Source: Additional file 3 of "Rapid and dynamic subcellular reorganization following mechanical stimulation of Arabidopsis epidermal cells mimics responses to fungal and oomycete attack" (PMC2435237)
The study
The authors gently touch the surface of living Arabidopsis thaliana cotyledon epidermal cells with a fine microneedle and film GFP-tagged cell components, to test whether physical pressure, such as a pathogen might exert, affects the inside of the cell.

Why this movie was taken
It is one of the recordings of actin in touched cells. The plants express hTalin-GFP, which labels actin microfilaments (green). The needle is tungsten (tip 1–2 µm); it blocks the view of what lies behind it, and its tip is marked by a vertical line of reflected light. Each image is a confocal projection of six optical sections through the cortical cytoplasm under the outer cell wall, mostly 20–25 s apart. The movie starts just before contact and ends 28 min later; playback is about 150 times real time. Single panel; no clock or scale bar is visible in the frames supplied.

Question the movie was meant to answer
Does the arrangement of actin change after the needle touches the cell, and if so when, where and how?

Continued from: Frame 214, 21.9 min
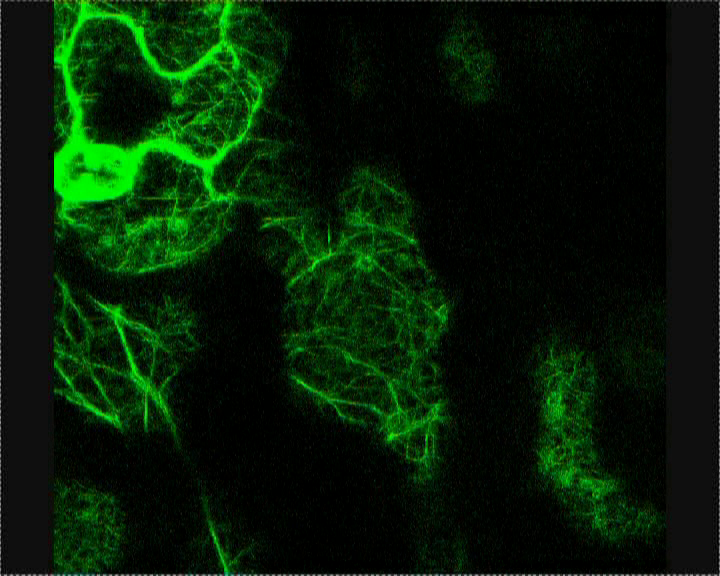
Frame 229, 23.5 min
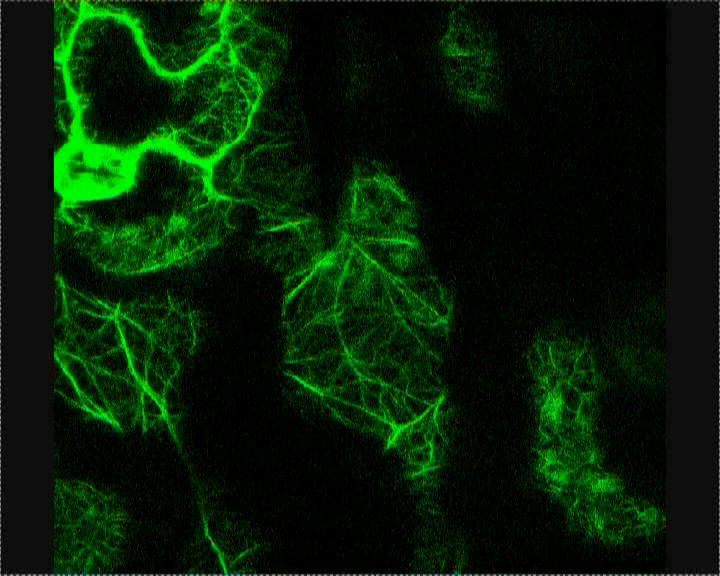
The touched cell rebuilds its actin into the clearest radial array so far, so the loosening at 21.9 min was a pause rather than the end of the response. At 22.4 min the near-margin bundle thickens directly beneath the tip and continues over the far flank as an arch. By 23.0 min thick bundles from the near margin, the far flank and a transverse course meet at one apex with finer descending strands. Existing filaments were probably captured and bundled there, perhaps with new nucleation. The apex lies slightly to the far-flank side of the tip rather than exactly under it. The ring-like node farther out, at the long-standing rounded body, is a separate point where bundles attach for a while, which suggests that organelles may also anchor these tracks.

At 23.5 min the tip's reflected line disappears, yet the apex persists, so reflection cannot account for it. The needle has probably not lifted: its shaft still blocks the same strip of the cell, and untouched cells change how much cortex they show, so a shift in imaged depth is the likelier reason. That shift could also help reveal the wavy strand now descending from the apex toward mid-cell. Untouched cells still rearrange, but none builds a comparable array.

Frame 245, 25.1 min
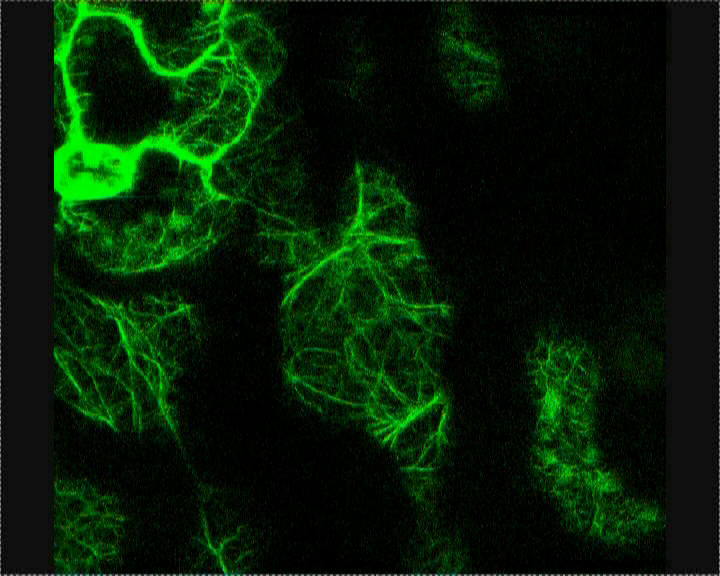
The touched cell keeps its radial actin array for another minute and a half while replacing most of the bundles in it, so the focus outlasts its individual spokes. By 24.0 min the wavy strand becomes a thick, continuous track from the apex to the lower corner. By 24.6 min it breaks mid-cell, its upper part curling into a loop below the apex, and by 25.1 min curved fragments replace it. Severing, or myosin-driven buckling and sliding, could do this within half a minute.

The near-margin bundle meanwhile thickens into an arch, and the strand that was already faint in the upper lobe joins the apex and becomes thick by 25.1 min. It lies clearly to the side of the tip's earlier line, shifts sideways from image to image and merges smoothly with the other bundles, so it is actin rather than needle reflection. The shaft still blocks the same strip of the cell, so the needle remains in place, although how hard it presses is unknown.

The lower corner frays into a fan, and the untouched lobed cell splits its main bundle, so loosening away from the apex is probably ordinary turnover.

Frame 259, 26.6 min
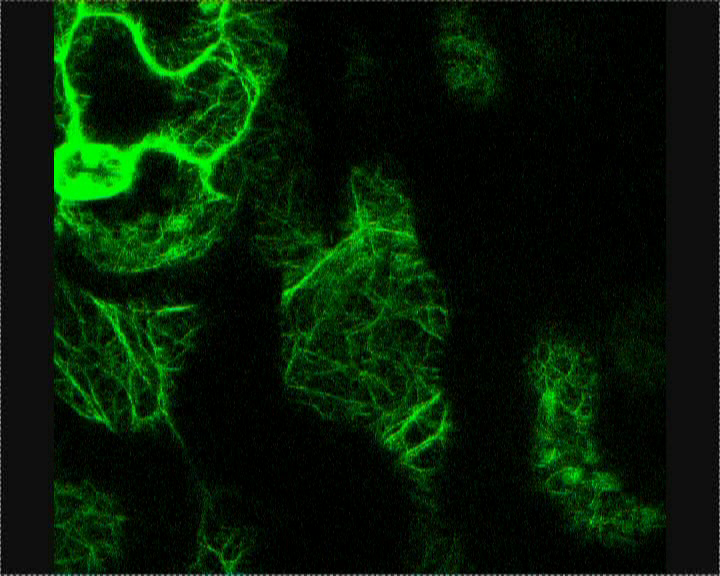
The touched cell simplifies its radial array but keeps the apex, pruning the descending spokes and retaining the bundles along its shoulders. The loop below the apex opens by 25.6 min, and fine strands fan down from the apex at 25.6 to 25.8 min, one reaching the near side margin. By 26.0 min most no longer connect to the apex, and by 26.6 min a fine mesh fills the space below. The near-margin bundle, which passes just beneath the needle, straightens and, with the far-flank bundle, forms a roof over this mesh. Spokes are probably detaching or being severed faster than new ones are captured, while the better-bundled tracks turn over more slowly.

The upper-lobe strand thins and tilts by 26.6 min, as expected of a turning-over actin bundle. The needle's dark outline still ends at its earlier position, so the tip remains over the cell, now beside the apex rather than on it.

The fan at the lower corner condenses into a few roughly parallel bundles. Untouched cells also remodel: the lobed cell's arm bundle fades, and the far-flank cell gains rounded dense bodies, so bundle loss alone is not touch-specific.

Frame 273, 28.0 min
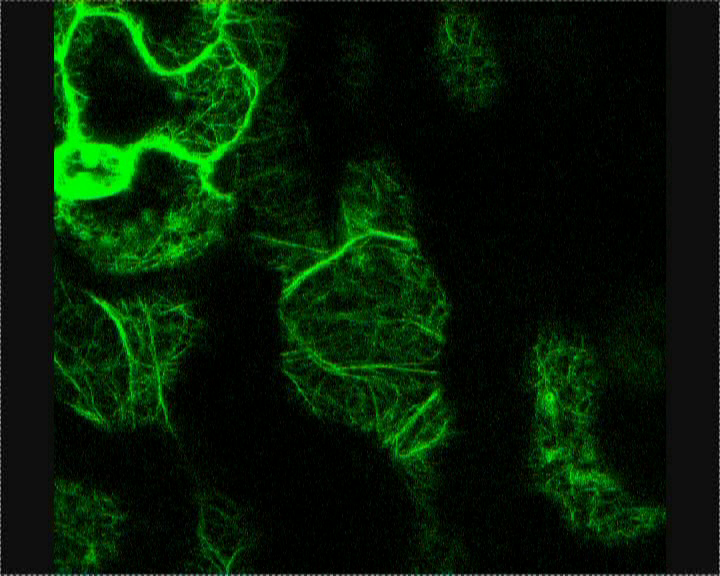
The touched cell ends the movie by fusing its shoulder bundles into one thick arch, so the focus at the needle is now less a radial array than a bent, continuous track. The apex is still a sharp junction at 27.1 min. By 27.5 min the two bundles join more smoothly, while the upper-lobe strand shortens into haze. Cross-linking proteins probably zip neighbouring filaments together as the finer spokes turn over. The needle is still in place at 28.0 min: its dark shaft and faintly outlined tip remain where they were, and the arch passes just beneath the tip but bends farther along, toward the far flank.

Lower in the cell, scattered strands gather into a transverse bundle by 27.5 min, and a straight strand on the adjoining shoulder sharpens toward the arch by 28.0 min. The untouched lobed cell also consolidates a long bundle, so bundling alone is not touch-specific.

Overall, actin beneath the tip was near the cell's average until about 6 min and stayed between 1.4 and 2.4 times that average from 10.3 min to the end. That supports a local, lasting response to pressure whose form keeps changing, though this is one cell.

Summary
Cotyledon epidermal cells keep a thin cortical layer of actin against the outer wall. Bundles there serve as transport tracks while finer filaments turn over. hTalin-GFP shows this network remodelling in every cell, touched or not, within half a minute.

The needle tip became visible at 1.9 min, and the touched cell showed no focus at first. A faint haze with a small dense spot gathered at the tip from 6.8 to 8.6 min, and a stronger patch appeared there at 10.3 min. From then on, actin beneath the tip stayed 1.4 to 2.4 times the cell's average, against about 0.95 before. It was weakest at 12.9 min and about twice the average from 13.9 min, while its form changed between cloud, compact patch and short filaments. Thick bundles joined it by 18.4 min. The focus loosened at 21.9 min, then bundles met in the clearest radial array at 23.0 to 23.5 min. The array's spokes were later pruned, and its shoulder bundles formed one thick bent arch by 28.0 min. Filaments were probably captured, bundled and released continually.

Meanwhile, the long tracks funnelled toward the cell's lower corner (8.8 to 11.8 min) gave way to more transverse bundles.

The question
Largely yes, for this cell. Actin changes beneath the needle, faintly about five minutes after the tip appears and clearly at about eight minutes. Its signal there roughly doubled and stayed high; no other area of similar size in the cell body, and none in the untouched cells that began with ordinary labelling, rose as much and stayed as high. The order, patch first and radial bundles later, resembles that described at powdery mildew penetration sites (PMC9531028). Other touched cells in the same study (Additional files 1 and 4) also build a lasting focus at the needle.

Four things limit this. Contact time and force are unknown. A change of detector settings at 9.3 min and later depth shifts interfere. Converging bundles also occur without touch: a small star lay in the upper part of the cell at 0.0 min, close to where the late apex formed, and a bright node formed at the far side margin about 18 min. Only one cell is touched, with no untouched actin recording to compare. The tip's bright line is lost from 23.5 min, but the shaft's dark outline stays in place to the end, so the needle had not left.

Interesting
First, the amount of actin and its arrangement behave differently. The amount rises to a plateau with modest dips, while patch, cloud, star and arch replace one another within a minute or so. Nucleation may set the amount while bundling and release set the form, perhaps with calcium changes. I am fairly sure of the pattern but not of its cause. Faster full-depth stacks with a calcium sensor, and with a reflection channel to exclude the needle, would test it.

Second, the apex of the late array lies beside the tip, and the bend of the arch at 28.0 min lies farther toward the far flank, although the needle outline does not move. The array may become self-sustaining and slide along the cortex. In Additional file 4 a bright actin cloud is still present in the last image, after the needle's shadow has gone, so a focus can outlast the needle at least briefly. Withdrawing the needle at a recorded time and tracking the array would show for how long.

Third, three rounded bodies near the needle keep almost the same places for many minutes, and bundles attach to one of them at 21.9 to 22.4 min. They are probably actin-wrapped organelles, perhaps small epidermal chloroplasts, which move to the cell surface during attempted fungal entry (PMC8137707). Here none moves to the tip. A plastid marker in touched and mock-treated cells would identify them and show whether pressure alone ever recruits them.

